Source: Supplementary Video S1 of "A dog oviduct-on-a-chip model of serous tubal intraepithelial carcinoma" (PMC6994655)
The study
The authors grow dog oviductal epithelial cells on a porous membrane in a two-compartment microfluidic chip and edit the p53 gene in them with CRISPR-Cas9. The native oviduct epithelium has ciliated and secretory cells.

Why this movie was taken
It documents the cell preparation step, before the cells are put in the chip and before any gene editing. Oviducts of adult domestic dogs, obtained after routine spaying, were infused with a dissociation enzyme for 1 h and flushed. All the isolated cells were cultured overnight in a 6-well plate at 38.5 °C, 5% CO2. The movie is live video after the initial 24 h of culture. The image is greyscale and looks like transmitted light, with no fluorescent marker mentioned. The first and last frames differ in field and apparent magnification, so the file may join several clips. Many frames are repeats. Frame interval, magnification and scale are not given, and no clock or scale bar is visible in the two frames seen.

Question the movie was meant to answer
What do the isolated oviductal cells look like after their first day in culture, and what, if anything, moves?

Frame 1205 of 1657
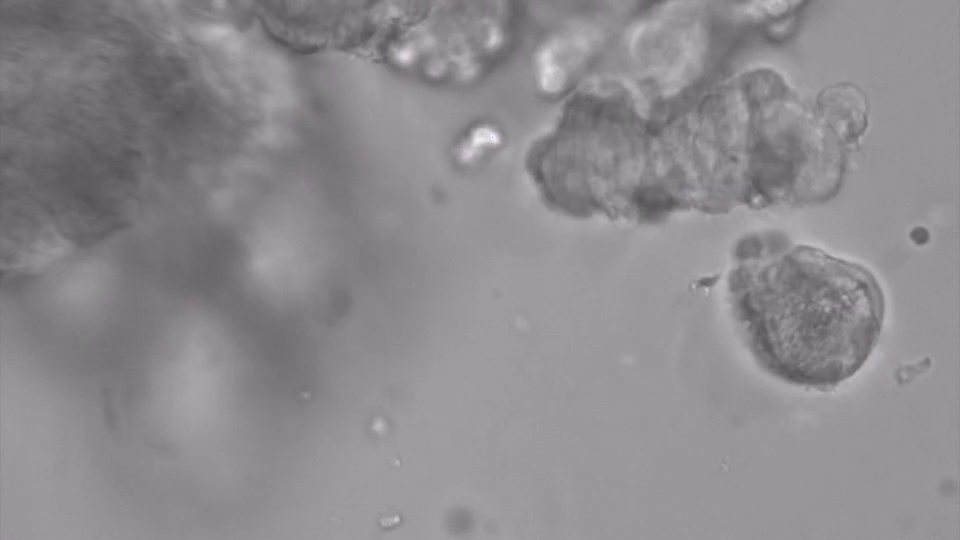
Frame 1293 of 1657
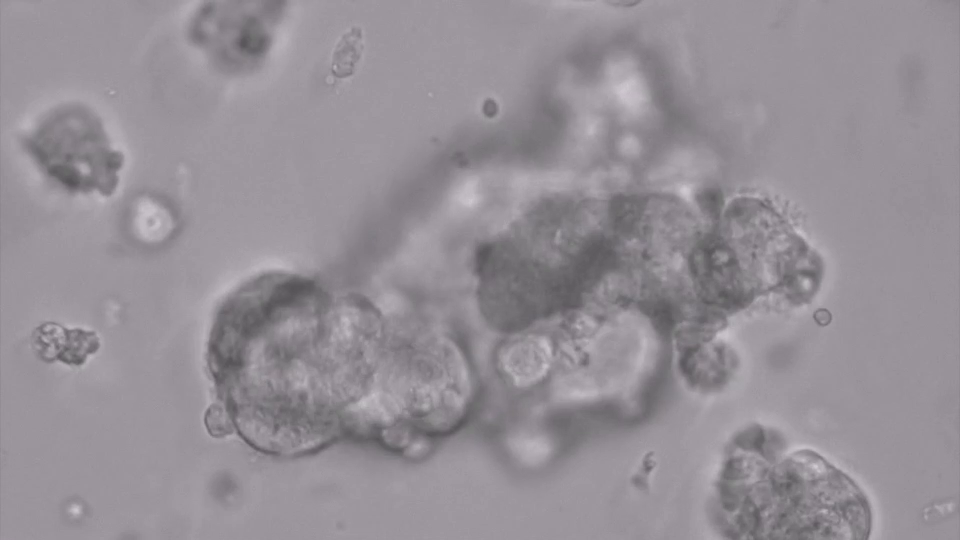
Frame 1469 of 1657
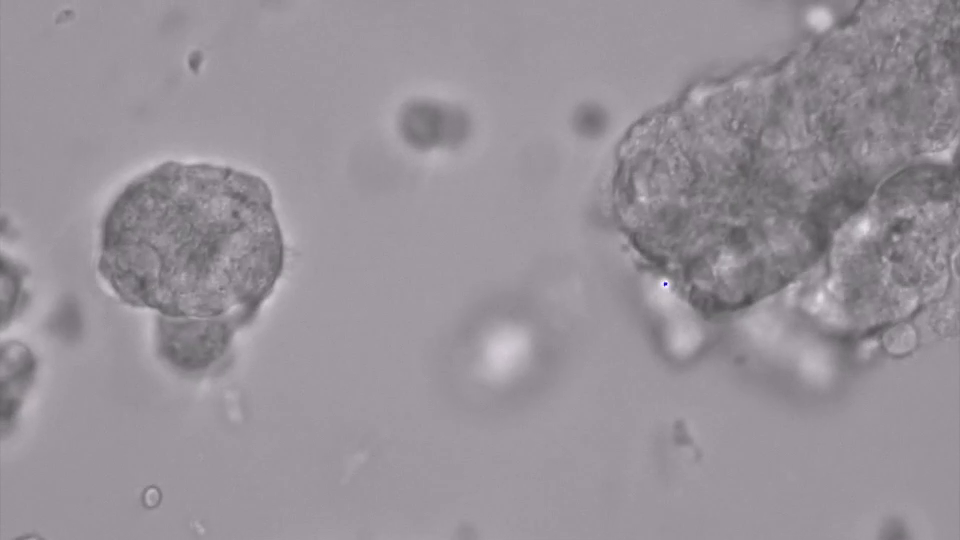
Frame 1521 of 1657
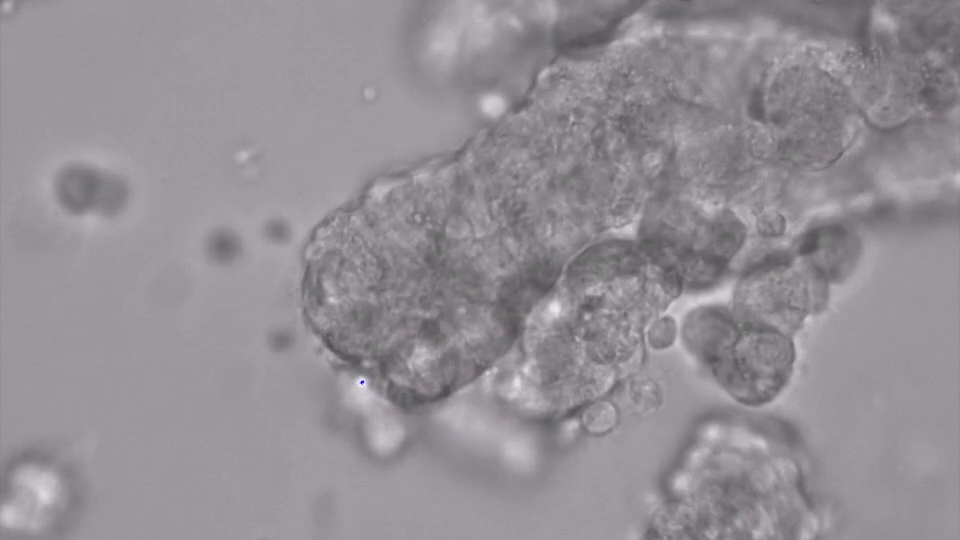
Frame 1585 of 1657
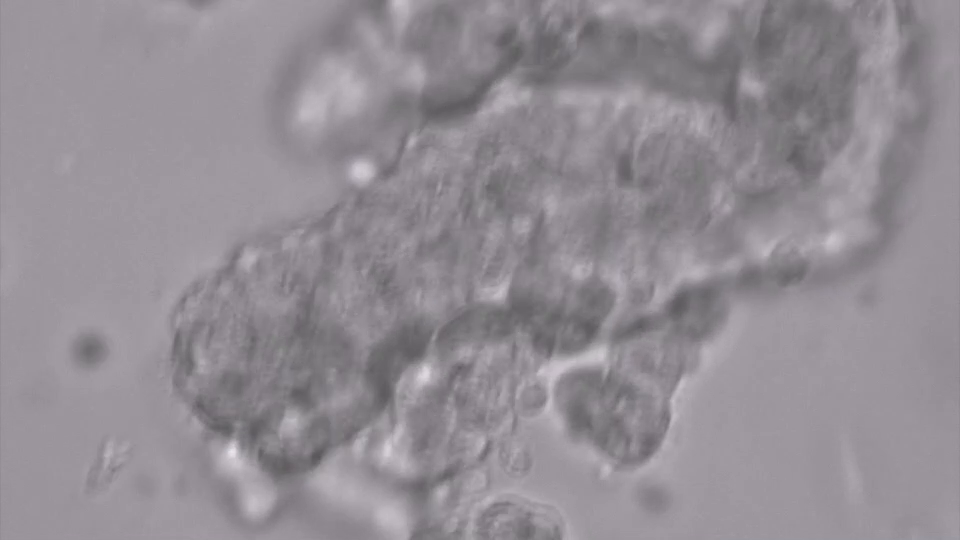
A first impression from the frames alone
Hair-like border whose fine pattern keeps changing while the tissue under it stays still. This is the closest the movie comes to showing beating cilia directly. In sharp views the rounded end carries short projections. By the earlier frame-by-frame comparison, their pattern changed more than the tissue behind them while the piece hardly moved. Known biology: oviductal ciliated cells carry motile apical cilia. Inference: a ciliated, outward-facing apical surface survived enzyme and a day in culture. Compression noise at a high-contrast edge is the main rival.

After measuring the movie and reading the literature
Outward-facing beating cilia on dog oviduct tissue pieces
On one small piece of dog oviduct lining, after a day in culture, fine hairs on the outer surface keep changing while the tissue beneath stays still, which fits the outward beating cilia that the authors themselves report for this movie.

The oviduct lining carries motile cilia on its inner, apical face. When it is broken into pieces, that face may end up outside. The question is whether the hairy border of one piece really changes while its tissue stays still.

On that one piece it does. What could not be tested comes first: the movie cannot give a beat cycle or frequency, there is no stain or dynein block of these pieces, and passive hairs shaken by flow are not strictly excluded. 'Beating cilia' is therefore an inference for this border.

What is seen: short projections outside a sharp cell border. The named span is not one shot, since the stage moves within it, and before the span what appears to be the same piece changes aspect. In 1366-1443 it is nearly still. After registering its two parts separately and removing leftover motion, the fringe at matched contrast varied by 2.81 grey levels; all five control regions in the piece gave 1.21-1.49 and two still free clumps 1.23 and 1.47. Seven of nine fringe patches exceeded the highest of 90 interior patches, and the fringe exceeded the interior in 17 of 17 frames. Kept frames were almost uncorrelated at the fringe (0.07), which argues against slow drift. The early clip, 1279-1294, gave the same order: fringe 2.51, interior 1.71, smooth tip 0.89.

What went against it: two of nine fringe patches were near interior level; where local contrast is almost nil the fringe is not above the controls; the lobe drifts before 1393. A second piece, 1609-1657, was mixed: its left rim was modestly above its interior (1.76 against 1.40) but its upper rim was not (1.17), and an out-of-focus clump reached 1.61. So the claim is kept to one piece.

The likeliest cause is motile cilia on an outward apical face. Whether that face survived isolation or was re-made overnight cannot be told, because no earlier time was filmed.

None of this is new. The source Methods say the cells 'formed floating vesicles with outward beating cilia (Supplementary Video S1)'. All four figures and the supplement were opened; Figs. 1c and 3a show cilia in later chip cultures, the rest do not bear on it. The same arrangement is known in bovine oviduct spheroids and human nasal spheroids, spinning and not. What remains is the edge-matched control the first reader asked for, so interest is low.

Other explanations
1. Compression noise at a high-contrast edge, about 3%. For: the file is compressed and every edge has some variance (1.2-1.6). Against: equal-gradient edges vary about half as much, sharper edges stay low, and 17 of 17 frames show the excess.
2. Stage jitter, focus breathing or lobe drift, about 2%. For: the lobe drifts before 1393 and the early clip is less well registered. Against: survives local registration, gradient regression and late frames; fringe lag-1 is 0.07 where interior is 0.30.
3. Non-motile hairs or mucus strands shaken by flow or Brownian motion, about 2%; not excluded by any test here. For: particles drift past. Against: projections are short, close-set and fixed in place, and the source reports beating.
4. Not a rival to cilia but to 'survived': polarity re-made in culture. Cannot be separated, no earlier time point.

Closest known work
Nearest is the source itself, PMC6994655 (opened): the same claim for the same movie, without measurement.
PMC10293210 (opened in passages): bovine isthmic fragments form floating spheroids after 2 days; at day 4 the apical side is outward as shown by motile cilia, with acetylated tubulin. Differs in species, time and selected uniform spheroids.
PMC5364668 (opened in passages): human nasal explant spheroids with outward cilia, 9.3 Hz in healthy donors, some spinning and some not. Differs in tissue and in high-speed imaging.
A search on dog oviduct cilia in culture gave no closer title. Left as new: only the local edge-matched measurement on one piece.

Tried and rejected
A first variance map without local registration had a bright lobe rim that was partly lobe drift; replaced. Lag-1 values printed in a check were wrongly normalised and are discarded for those in a check. The first early-clip registration was poor and is used only to show projections; it was redone with better alignment. The second piece was tested as a repeat and gave a mixed answer. Frequency was not estimated. Positive control: drifting debris and the moving spheroid light up strongly in the same map.

